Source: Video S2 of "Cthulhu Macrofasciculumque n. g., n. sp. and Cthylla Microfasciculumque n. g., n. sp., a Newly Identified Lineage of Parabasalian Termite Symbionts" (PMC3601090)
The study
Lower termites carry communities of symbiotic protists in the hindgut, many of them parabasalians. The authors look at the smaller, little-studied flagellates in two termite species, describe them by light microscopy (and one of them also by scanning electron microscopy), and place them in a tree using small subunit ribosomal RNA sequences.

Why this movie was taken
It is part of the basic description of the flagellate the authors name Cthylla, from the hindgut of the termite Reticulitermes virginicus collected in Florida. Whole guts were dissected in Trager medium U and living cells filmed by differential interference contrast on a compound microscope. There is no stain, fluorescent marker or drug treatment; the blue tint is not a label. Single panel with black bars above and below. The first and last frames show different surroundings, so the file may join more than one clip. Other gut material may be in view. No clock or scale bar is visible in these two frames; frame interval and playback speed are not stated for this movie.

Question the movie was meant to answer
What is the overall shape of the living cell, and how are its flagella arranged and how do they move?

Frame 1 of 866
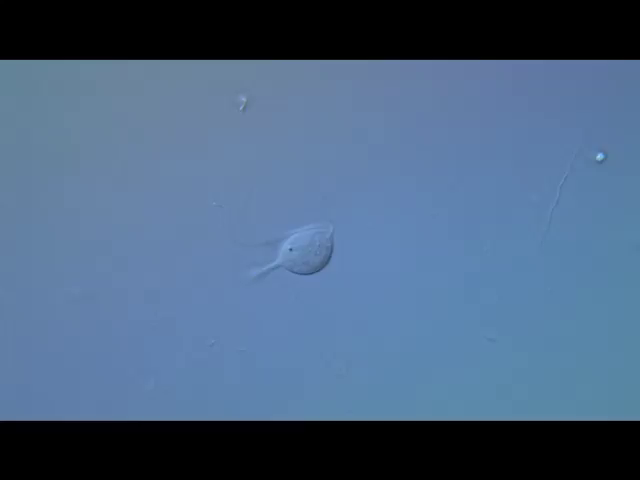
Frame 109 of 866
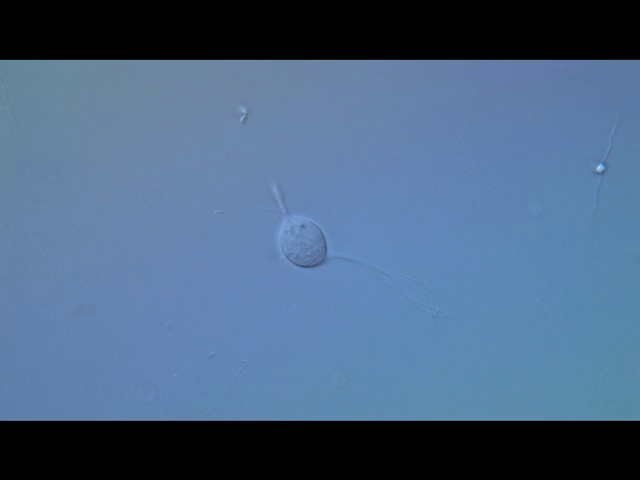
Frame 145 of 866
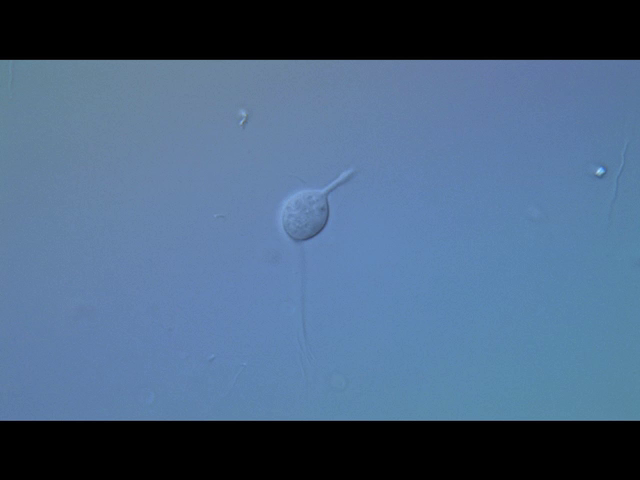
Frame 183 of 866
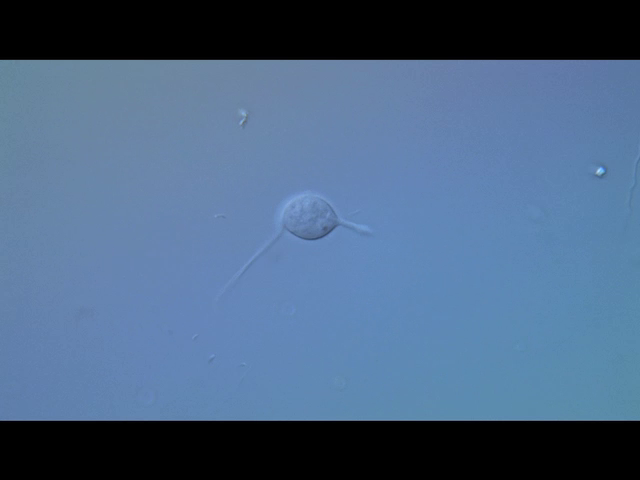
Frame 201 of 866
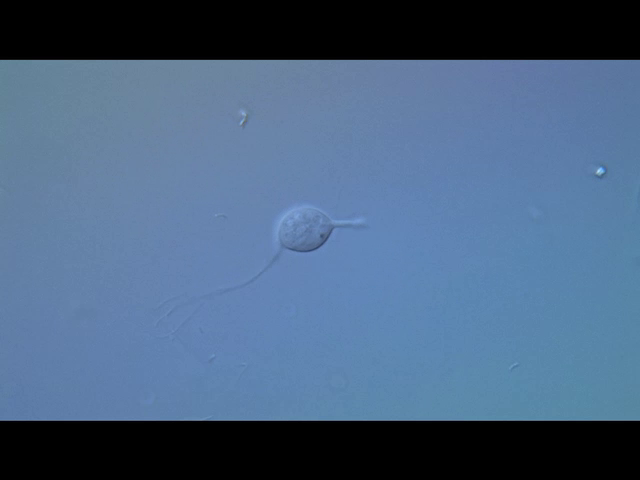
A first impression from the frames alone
Both cells turn clockwise in the image, so the turning has a shared handedness as well as a one-way bias. Seen: the first cell's stalk passes from lower left through up, right and down again, about two clockwise turns by frame 483. The second cell's stalk goes from right-pointing (485-689) to downward (840-865), a smaller net clockwise turn. In both, the bundle folds onto the same side as viewed along the anterior direction. The notes record one-way turning within each cell but not that the sense matches. Inference: if a body-fixed asymmetry alone set the sense, viewing a cell from its opposite face should reverse it. A match therefore suggests a preferred face toward the glass, a surface-induced turning bias, or chance. With two cells, chance is a serious rival.

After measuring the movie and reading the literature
Small termite-gut swimmers all turn clockwise on video
In both filmed cells of this small termite-gut swimmer, each backward stroke of the flagella runs down the cell's left side on screen and turns it clockwise, and four clips of a related swimmer show the same stroke side, but there are too few cells to tell a real preference from chance.

What cannot be tested comes first. To say that these cells prefer one face against the glass, one must know which face is up, which surface is near, whether the image is mirrored, and must see many cells. None of this is in the files or in the passages read.

What is seen is clear in the first Cthylla cell. Its flagella gather into a bundle, reach forward and whip back along one flank, and each backstroke kicks the body clockwise: 11 of 11 fast turns, with slow partial recoil, net 735 degrees. The second cell barely turns until about frame 700, then ends 86 degrees clockwise, after also rolling. So 2 of 2 cells match, one weakly. In both the backstroke lies on the left, facing the anterior. Debris does not rotate.

Fold side and turning sense are probably one fact: an oar on the left turns the boat right. The real question is why both cells show the stroke on the same side, and with two cells that is a coin toss.

The related genus Cthulhu adds four clips. By eye all four fold left. Two turn clockwise, by 489 degrees and by about 1,415 degrees from hand-read angles; two have no net turn; none goes the other way. Six of six on one side would have a 3% chance if all were different cells, which is unknown.

Several results went against me. An automatic side score agreed in clips 3 and 4 (62 of 81 and 42 of 47 frames) but not in clip 2 (47 of 109), and was even in clip 1 (18 of 36). In clip 4 it was as left-sided after rebounds as after kicks, so it is not specific to the stroke. Frames where it favoured the right show extended or splayed flagella, but that check was not blind. Two Cthylla stills, Fig. 4C and 4E, possibly one cell, show the bundle leaving on the right.

I therefore rate chance with a body-fixed one-sided beat at about 50% and a preferred face at about 38%. The paper describes the hooked backstroke and pictures it, without mentioning turning. One-flagellum Chlamydomonas under a coverslip turned one way in 44 of 46 cells, and Leishmania's beat has a fixed polarity. What is left as new is a small, stroke-locked example in these flagellates.

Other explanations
1. Preferred face near glass, from a non-planar beat or body shape: evidence as above; about 38%.
2. Surface-induced circling independent of face (as in bacteria): FOR a shared sense; AGAINST kicks follow individual one-sided strokes and 2 of 4 S1 clips have no net turn; about 8%.
3. Imaging artefact: a fixed mirror cannot create agreement; one flipped clip could, but Fig. 4A and 4B show arrangements like cell 2 and cell 1 of the movie; stage rotation excluded by debris; about 4%.
4. Chance with a body-fixed one-sided beat (leading, about 50%): explains one-way turning within each cell; FOR n=2 in Cthylla and possible opposite-face stills; AGAINST the same stroke side by eye in four S1 clips.

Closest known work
Nearest, opened: PMC12053360 (passages), uniflagellate Chlamydomonas under a coverslip, 44 of 46 live cells counter-clockwise from above. Same: one-sided propulsion near glass with a shared sense. Differs: alga, one flagellum, cells adsorbed to glass, large n. 
Opened: PMC7595685 (passages), Leishmania's asymmetric beat has a fixed polarisation and rotates the cell. Same: body-fixed stroke turns the cell. Differs: refers to internal structure, no preferred face.
Not opened, abstract text only: PMC4354980 and PMC10729817 (sperm circling and rolling), PMC13078776 (E. coli clockwise circling).
Left as new: the description of stepwise, stroke-locked one-way turning in 2 Cthylla cells and 2 of 4 Cthulhu clips. Checks found no paper on turning sense in termite parabasalids, in titles and abstracts only.

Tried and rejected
First segmentation lost cell 2; redone. First cell 2 track jumped to the bundle after frame 750; redone with a mask. Automatic unwrapping of S1 clip 4 gave false counter-clockwise runs (its net was -490 deg); frames there show clockwise kicks, so hand-read angles were used, with no step above 115 deg, error perhaps 10-15 deg by my estimate. The S1 left/right score was not specific enough. Fig. 4 stills show emergence side, only a proxy for stroke side.

